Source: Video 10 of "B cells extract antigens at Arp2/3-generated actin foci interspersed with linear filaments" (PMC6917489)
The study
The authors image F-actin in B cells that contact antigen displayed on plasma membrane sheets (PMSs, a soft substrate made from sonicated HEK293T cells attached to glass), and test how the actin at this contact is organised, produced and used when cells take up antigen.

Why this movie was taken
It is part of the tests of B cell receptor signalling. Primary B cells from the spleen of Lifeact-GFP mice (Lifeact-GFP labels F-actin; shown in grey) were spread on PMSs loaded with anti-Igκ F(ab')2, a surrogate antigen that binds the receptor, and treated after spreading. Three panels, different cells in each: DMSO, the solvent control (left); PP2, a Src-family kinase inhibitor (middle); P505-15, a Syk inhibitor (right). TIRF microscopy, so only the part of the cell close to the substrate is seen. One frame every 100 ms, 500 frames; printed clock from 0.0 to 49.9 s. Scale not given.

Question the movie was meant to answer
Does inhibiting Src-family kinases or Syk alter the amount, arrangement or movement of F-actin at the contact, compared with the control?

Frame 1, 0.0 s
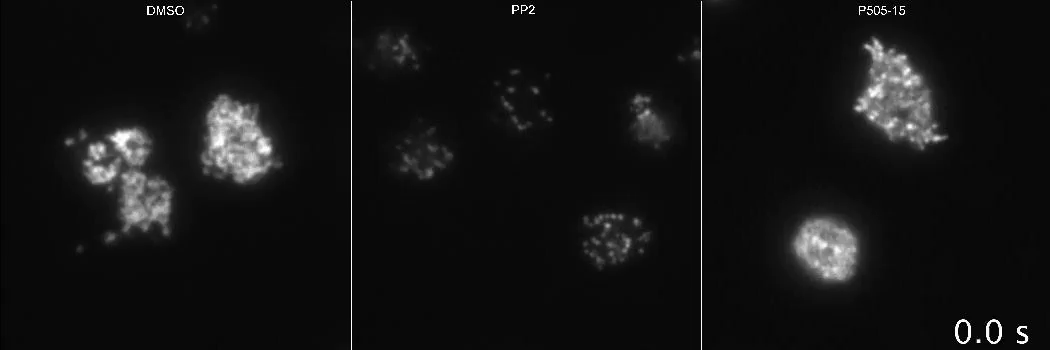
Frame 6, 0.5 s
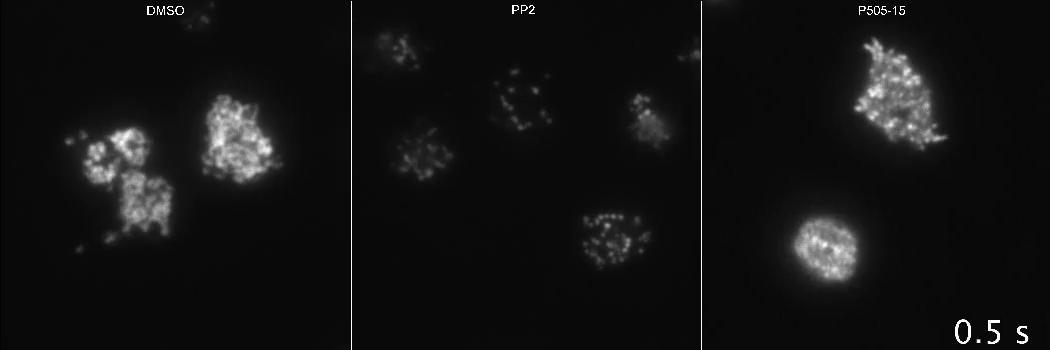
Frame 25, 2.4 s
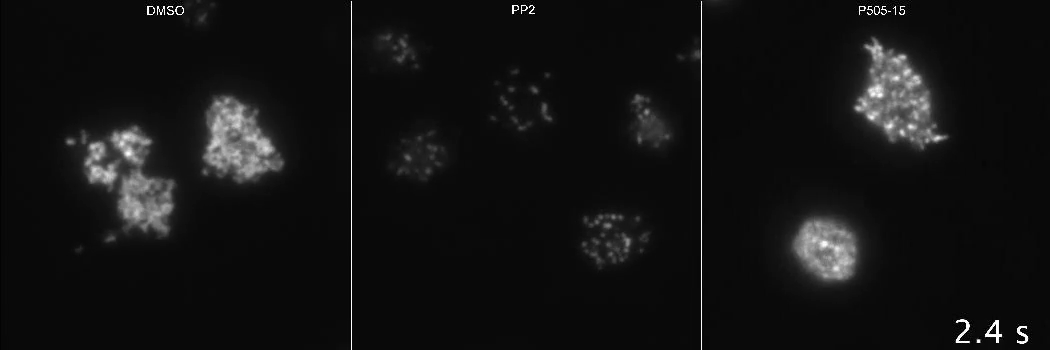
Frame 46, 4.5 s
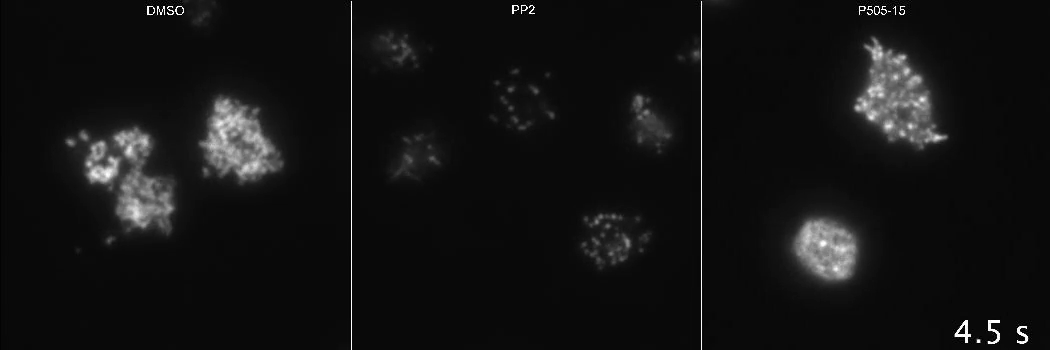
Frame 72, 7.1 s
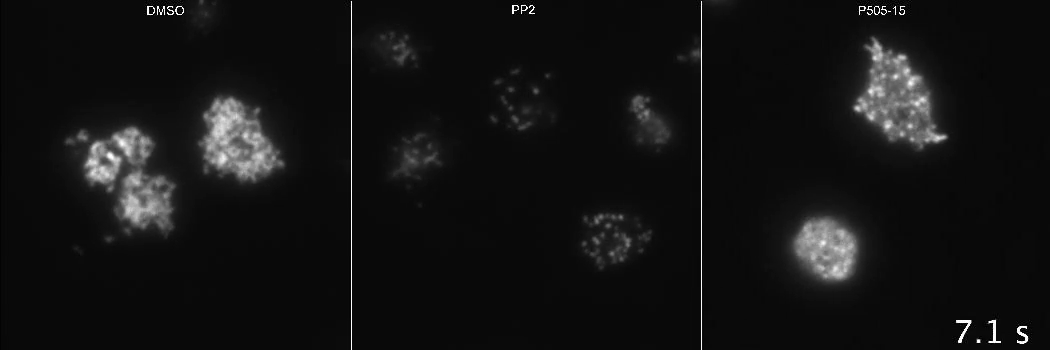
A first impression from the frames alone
Syk inhibition may separate how much actin is held from how fast it is rearranged. Frames: both Syk-inhibited cells keep dense F-actin and nearly fixed outlines, while control mesh is rearranged within seconds. In the earlier notes, 40-59% of foci were still in place after five seconds against 12-17% in control. Known: Syk acts downstream of receptor-proximal Src kinases and promotes actin assembly, so simple loss of signalling predicts less actin, not equally abundant but more persistent foci. Inference: Syk may drive disassembly or renewal (for example through cofilin or PLCγ2-linked pathways) as well as assembly, while Syk-independent Src signalling keeps the total up. Only two cells, and foci stand out differently from control mesh, which could bias persistence scores.

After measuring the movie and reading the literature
Actin persists longer with Syk blocked: already reported
In the two B cells shown with the signalling enzyme Syk blocked, contact-site actin looks as plentiful as in control cells, but its spots stay in place longer and the cell edge moves less; the paper already reports the longer-lived, less mobile spots, on average a modest effect.

B cells touching antigen on a soft membrane sheet build a mesh of short-lived actin foci and fibres. The first reader noticed that two cells treated with the Syk inhibitor P505-15 keep dense actin but rearrange it slowly. No movie shows a cell before and after drug, or filament exchange, so cause cannot be tested here.

The observation holds. Displayed actin is alike in the P505 cells (91, 107) and DMSO regions (98, 90), with comparable bleaching. With foci picked at equal density, 66% and 50% stay in place for 5 s, above 14 of 14 control cells from five movies (18-47%); chance is about 11%. Contrast-free correlation gives 0.73 and 0.59 against 0.35-0.56 in this movie's DMSO cells.

Some results go the other way. Three of 14 controls reach or exceed the lower P505 cell in correlation. Once lasting structure is removed, P505 half-times (3.2, 2.7 s) exceed DMSO here (1.4-2.1 s), but one antigen-stimulated control reaches 2.9 s, and an anti-MHC II and a blebbistatin cell exceed both.

The paper already reports the main result: foci under PP2 and P505-15 'had increased lifetimes and reduced lateral mobilities'. Fig 4-S1E,F plots it per cell, by eye about 2.0 to 2.3 s and 55 to 45 nm/s for P505-15, so the population effect is modest. The separation of amount and pace is nearly there too: PP2 is said to lower total F-actin, and no such loss is stated for P505-15.

That Syk drives disassembly is untested. Slower assembly balanced by slower disassembly would look the same, and PP2 foci also persist (4 of 5 cells above all controls). Precedents exist: Syk-knockout phagocytes fail to clear actin from phagosomes, and B cells lacking cofilin or Wdr1 have static peripheral actin. In T cells, PP2 given beforehand reduces foci instead.

What I did not find reported is the near-fixed outline: 0.55 and 0.64 px per 10 s in 2 of 2 P505 cells, against 1.13 px or more in 14 of 14 controls and 5 of 5 PP2 cells; only a SMIFH2 cell comes near (0.80). Both P505 cells sit on brighter, more continuous sheet than the controls. Trapping at the sheet border is unlikely, as all four sides are equally still, but sheet density remains a rival. With two cells in one field this is a lead; edge kymographs and actin FRAP in the same cells before and after drug, on matched sheets, would decide it.

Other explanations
1. Substrate or field difference (about 30% as contributor): Fig 4-S1C shows both P505 cells on bright, continuous PMS, DMSO and PP2 cells on dim or patchy PMS. Simple trapping at the sheet border is unlikely: the upper P505 cell, whose right side lies over continuous sheet, has equally still edges on all four sides (0.53-0.59 px), and the lower also (0.58-0.67). An effect of sheet or antigen density is untested.
2. Cell-to-cell variation with n = 2 (about 25% for most of the size): 3 of 14 controls overlap the lower cell in correlation. Less likely for the direction, given p = 0.0004 and 0.0008 in the paper.
3. Foci contrast bias (about 5%): rank correlation and fixed-density foci keep the difference within this movie.
4. Bleaching, saturation, repeated frames (<3%): matched or absent.
5. Rounder or less healthy cells (about 15%): the lower P505 cell is round and protrusion-free, but the angular upper one shows the stronger effect. No viability readout.
6. Off-target action of 10 uM P505-15: untested.
7. For PP2 edges: outlines of dim, spotty cells are defined by separate foci, so their larger edge motion may be partly a segmentation effect.

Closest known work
Nearest: PMC6917489 (source, opened): same drug, cells and finding for foci lifetime and mobility. Left as new: only edge motion, and total F-actin under P505-15 (not plotted in what I read).
PMC7744523 (passages opened): Syk-knockout HL60 macrophage-like cells fail to lose F-actin around phagosomes; PLCgamma2 recruitment about halved, cofilin expression unchanged. Same idea that Syk promotes actin clearance; other cell, structure and timescale.
PMC8076898 (passages opened): cofilin or Wdr1 depletion or LIMK inhibition makes B-cell peripheral actin relatively static, retrograde flow down 50-89%. Similar phenotype; Syk not manipulated.
PMC4355629 (passages opened): PP2 before contact reduces T-cell actin foci. Opposite sign, other cell and timing.
PMC10715734 (passages opened): Arp2/3 or N-WASP inhibition shortens B-cell foci lifetime; no Syk inhibition in passages read.
PMC3418574 (abstract opening only): Syk and cofilin in CR3-regulated myelin phagocytosis.

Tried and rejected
Foci-contrast bias: rejected within the movie by rank correlation and fixed-density foci. Bleaching, saturation, duplicated frames: rejected. Whole-mask correlation over-counts fixed edges and gaps (two-cell DMSO mask half-time 28 s, longer than the lower P505 cell's 12.7 s), so replaced by interior masks with cells split. Correlation across movies: overlaps for the lower P505 cell, so not used as proof. Edge blur: rejected, widths overlap. Trapping at the sheet border: made unlikely by the side-by-side edge test. 'Src and Syk inhibition act identically': not kept, PP2 edges move and PP2 fluctuation half-times match DMSO. Cofilin or PLCgamma2: no readout.

